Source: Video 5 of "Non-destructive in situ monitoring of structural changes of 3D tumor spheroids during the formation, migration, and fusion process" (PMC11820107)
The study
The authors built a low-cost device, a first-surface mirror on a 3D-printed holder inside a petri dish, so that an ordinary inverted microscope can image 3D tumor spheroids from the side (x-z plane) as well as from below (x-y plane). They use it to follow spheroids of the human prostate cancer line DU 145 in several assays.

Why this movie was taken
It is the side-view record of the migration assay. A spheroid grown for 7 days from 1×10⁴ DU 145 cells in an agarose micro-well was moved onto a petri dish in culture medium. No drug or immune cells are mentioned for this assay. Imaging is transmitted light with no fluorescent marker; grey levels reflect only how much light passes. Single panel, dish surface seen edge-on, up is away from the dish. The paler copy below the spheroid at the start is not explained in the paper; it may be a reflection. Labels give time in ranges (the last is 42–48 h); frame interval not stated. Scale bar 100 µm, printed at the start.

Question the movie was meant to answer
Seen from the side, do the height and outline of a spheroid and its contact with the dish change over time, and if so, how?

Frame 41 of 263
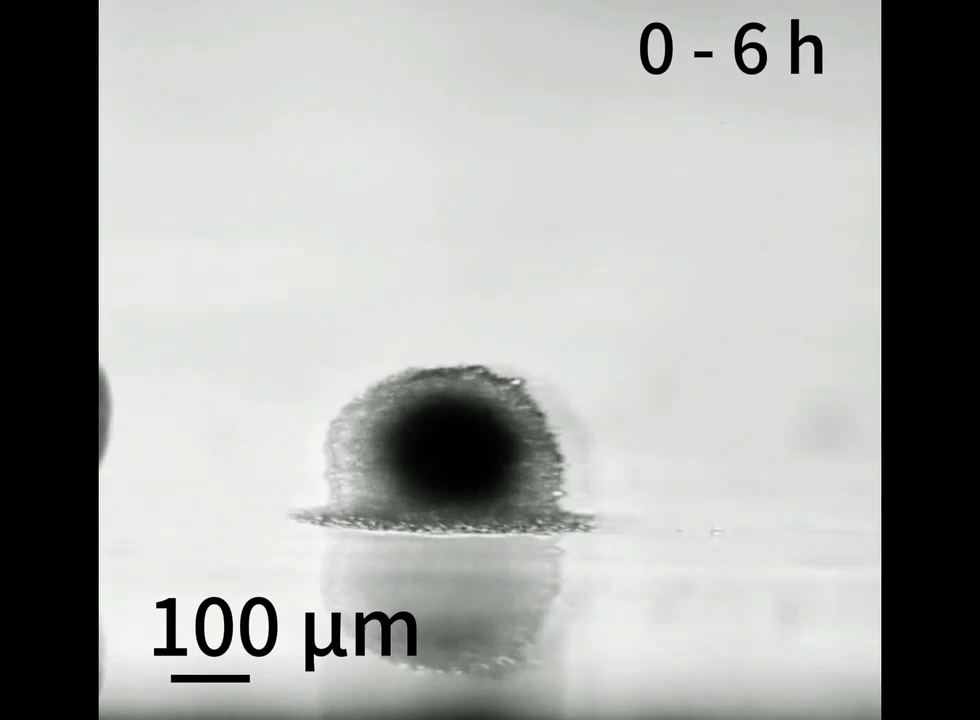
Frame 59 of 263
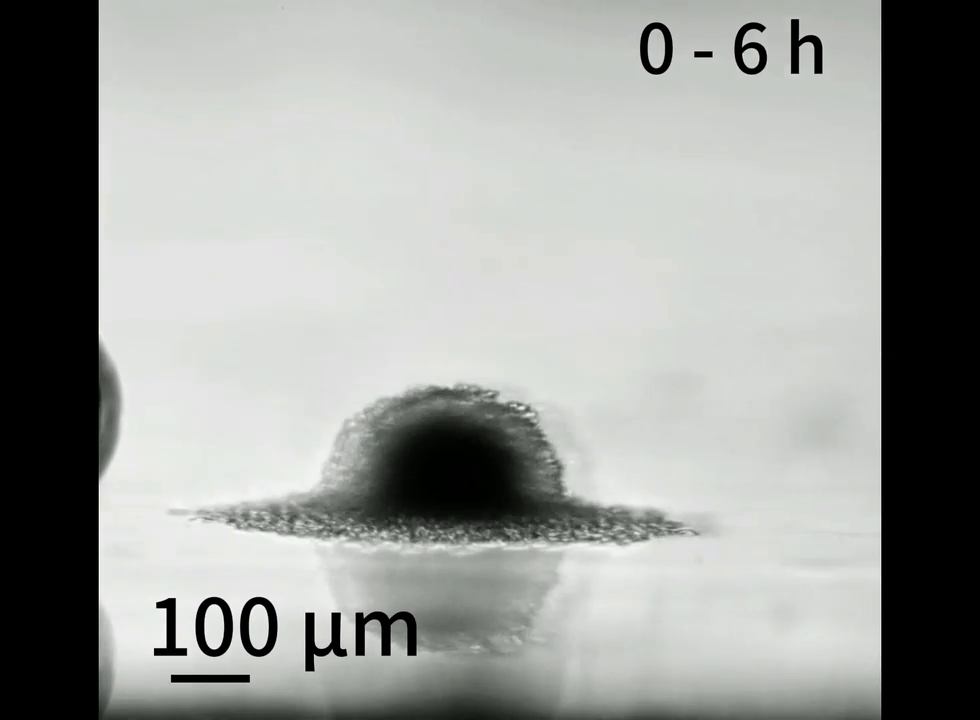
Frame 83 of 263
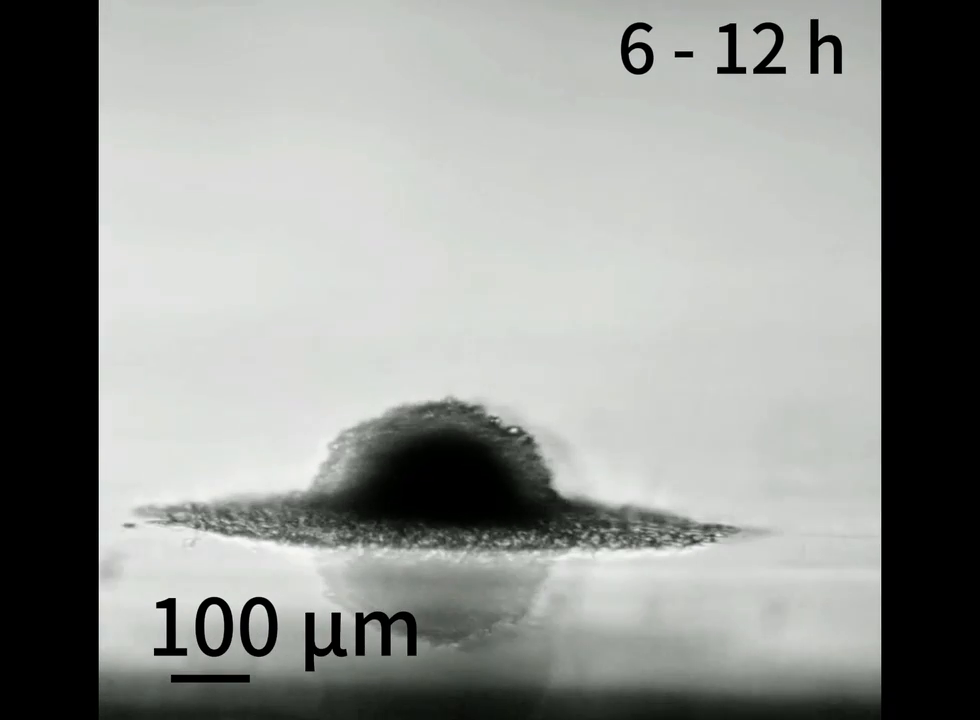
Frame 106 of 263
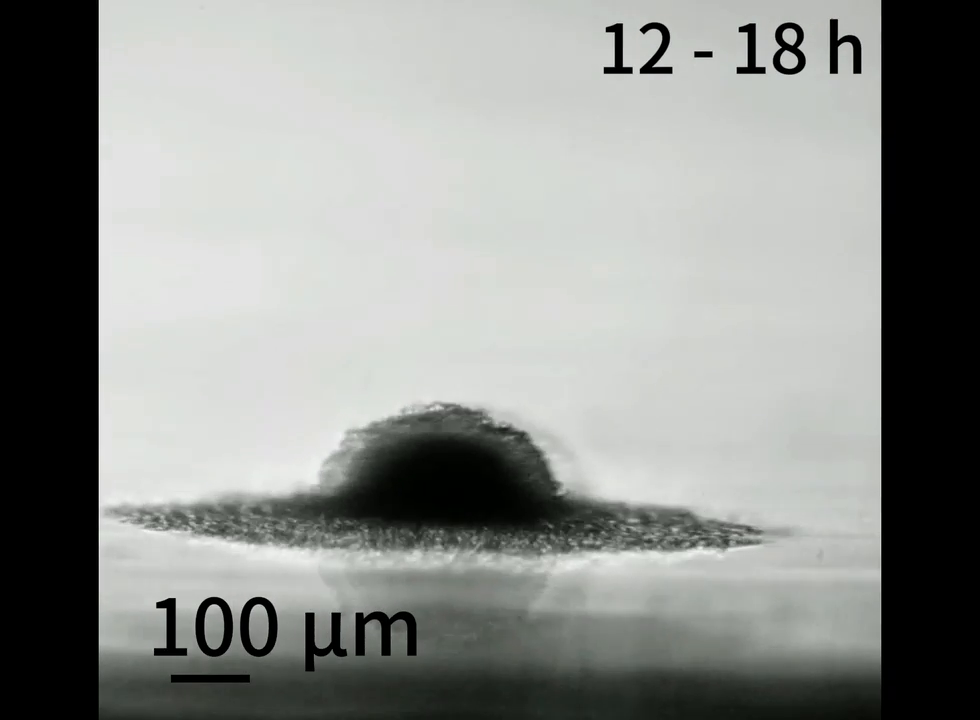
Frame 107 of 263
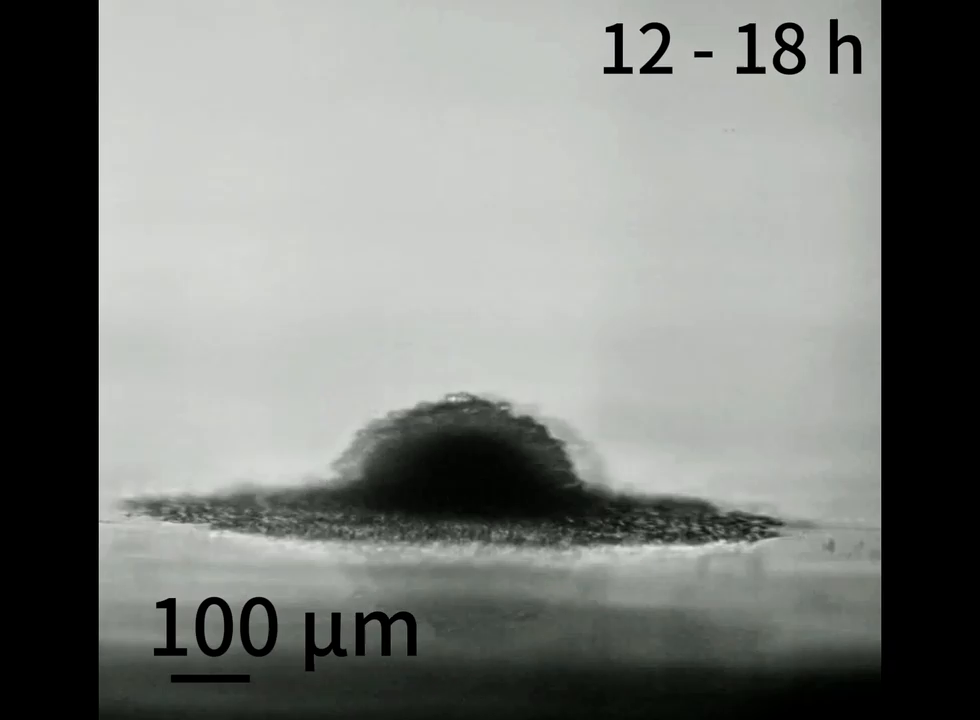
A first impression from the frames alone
The dome deflates on an almost fixed footprint. Seen: from about frame 41 the dome's base keeps nearly the same width although its height falls by roughly a third and the sheet around it grows to about three times that width. The dome neither slumps outward nor retracts as it loses cells. This resembles a liquid drop losing volume with a pinned contact line. Inference: something may hold that boundary, such as a contractile ring at the dome-sheet corner, strongly attached early basal cells, matrix laid down beneath the spheroid, or a balance of outflow and sagging. The corner is partly hidden by the oblique view, so the base width is approximate.

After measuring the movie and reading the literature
Spheroid mound flattens on a nearly steady base
In the one filmed tumour spheroid, the mound left behind as cells crawl out gets lower while the lowest part of it that can be seen stays about the same width, something the source paper already plots from below.

The decisive view is missing: after about frame 53 the line where the dome meets the dish is hidden. The visible corner sits 20-45 px above the contact plane, where the dome outline crosses the raised far edge of the sheet. The movie therefore cannot show a fixed footprint; it can show only how the visible lower flank behaves, in one spheroid.

That flank is steady. From frame 41 to 262 the dome's height falls from about 203 to 146 µm, mostly before frame 106, while the sheet widens from about 400 to 940 µm. Width about 70 µm above the dish stays between 295 and 324 µm. A second edge method, over 18 combinations of threshold, plane position and height, gives changes of -8% to +7%. Width higher up falls by half, so the outlines do register change. Earlier, the contact had visibly spread out to about the spheroid's own width.

Several measurements point the other way. The corner widens by 7.5%. Extrapolating the flank to the dish gives +12% with a circle but -6% with an ellipse, and width closer to the dish rises in the last, dim frames, where I think the outline catches the sheet. Slow slumping remains possible.

The source paper supplies the view from below, with three technical replicates: inner width falls only 6.8% over 100 h while total width approaches 3 mm and height falls from 242 to 131 µm. So the finding's substance is already reported. Its side-view width, however, rises from about 243 to 348 µm. The passages read do not reconcile the two; different measuring points, equator first and flared base later, could explain it (inference).

The simplest reading is passive drainage. Published work on spreading aggregates has cells permeating into a surrounding film, with the contact radius taken as nearly the aggregate radius. Breast-cancer spheroids seen from the side also keep a cap above a foot and film. The dome's lost volume spread over the new sheet would be about 8-12 µm thick, plausible for a monolayer, but that sum assumes the base and ignores growth and death.

Whether a ring, adhesion or matrix holds the boundary is untested; it needs stains and perturbations absent here. Videos 3 and 4 show no spreading on a dish and cannot test repetition. Verdict: the visible steadiness is real, the fixed footprint is likely but unseen here, and the finding is already in the source paper.

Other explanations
1. Slow outward slump hidden by the view. For: corner above the plane; circle +12%; Figure 4E width rising; flank leaning outward later. Against: ellipse -6%; fixed-height width flat; bottom view -6.8%, although that outline could be the equator early and the corner later. About 0.25.
2. Active holding of the boundary (contractile ring, early basal adhesion, matrix). Untested: needs actin, myosin or fibronectin staining and a cut or inhibitor, none available here. The movie neither supports nor excludes it. About 0.05.
3. Sagging balanced by outflow. Cannot be separated from the best explanation without cell tracking; counted with it.
4. Loss of volume by death or compaction rather than outflow. Cell counts needed, not available; the volume estimate makes it unnecessary. About 0.05.

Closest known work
PMC11820107 (source, opened): nearest; bottom-view inner width nearly constant and height falling, n = 3, but side-view width rising.
PMC5691206 (opened, keyword passages): nearest outside paper; contact-line radius between aggregate and precursor film 'nearly equal to the aggregate radius R_0', with cells permeating from aggregate into film. Differs in cells and fibronectin-coated substrate.
PMC12442610 (opened, keyword passages): side views of DCIS spheroids; controls keep a central cap with foot and precursor film. Its actin cable is at the outer front, not the dome-sheet corner.
PMC11942067 (opened, keyword passages): spheroid spreading rates only in what was read.
PMC11908352, PMC11696905: search abstracts only.
What is left as new: only a continuous side-view trace of lower-flank width in one spheroid, not a new phenomenon.

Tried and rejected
First segmentation missed the pale left rim and failed in frames 110-130; replaced by a gradient outline and then checked with a contrast-normalised edge. Corner tracking in frames 110-130 is noisy (sd 30 µm). Width at 45 px on the gradient outline rises to 368-383 µm in frames 224, 245 and 262; I attribute this to the outline catching the sheet under darker, blurred illumination and chose 55 px after seeing it, so it is reported as a result against constancy. Width at 65 px falls about 10% on the gradient outline (319 to 288 µm). Dark-core size depends on exposure and was dropped. Frames 2-31 are frozen, many later frames are near-duplicates and the view shifts around frames 107-131, so frames are not independent and no rate was fitted. Several searches returned unrelated papers.

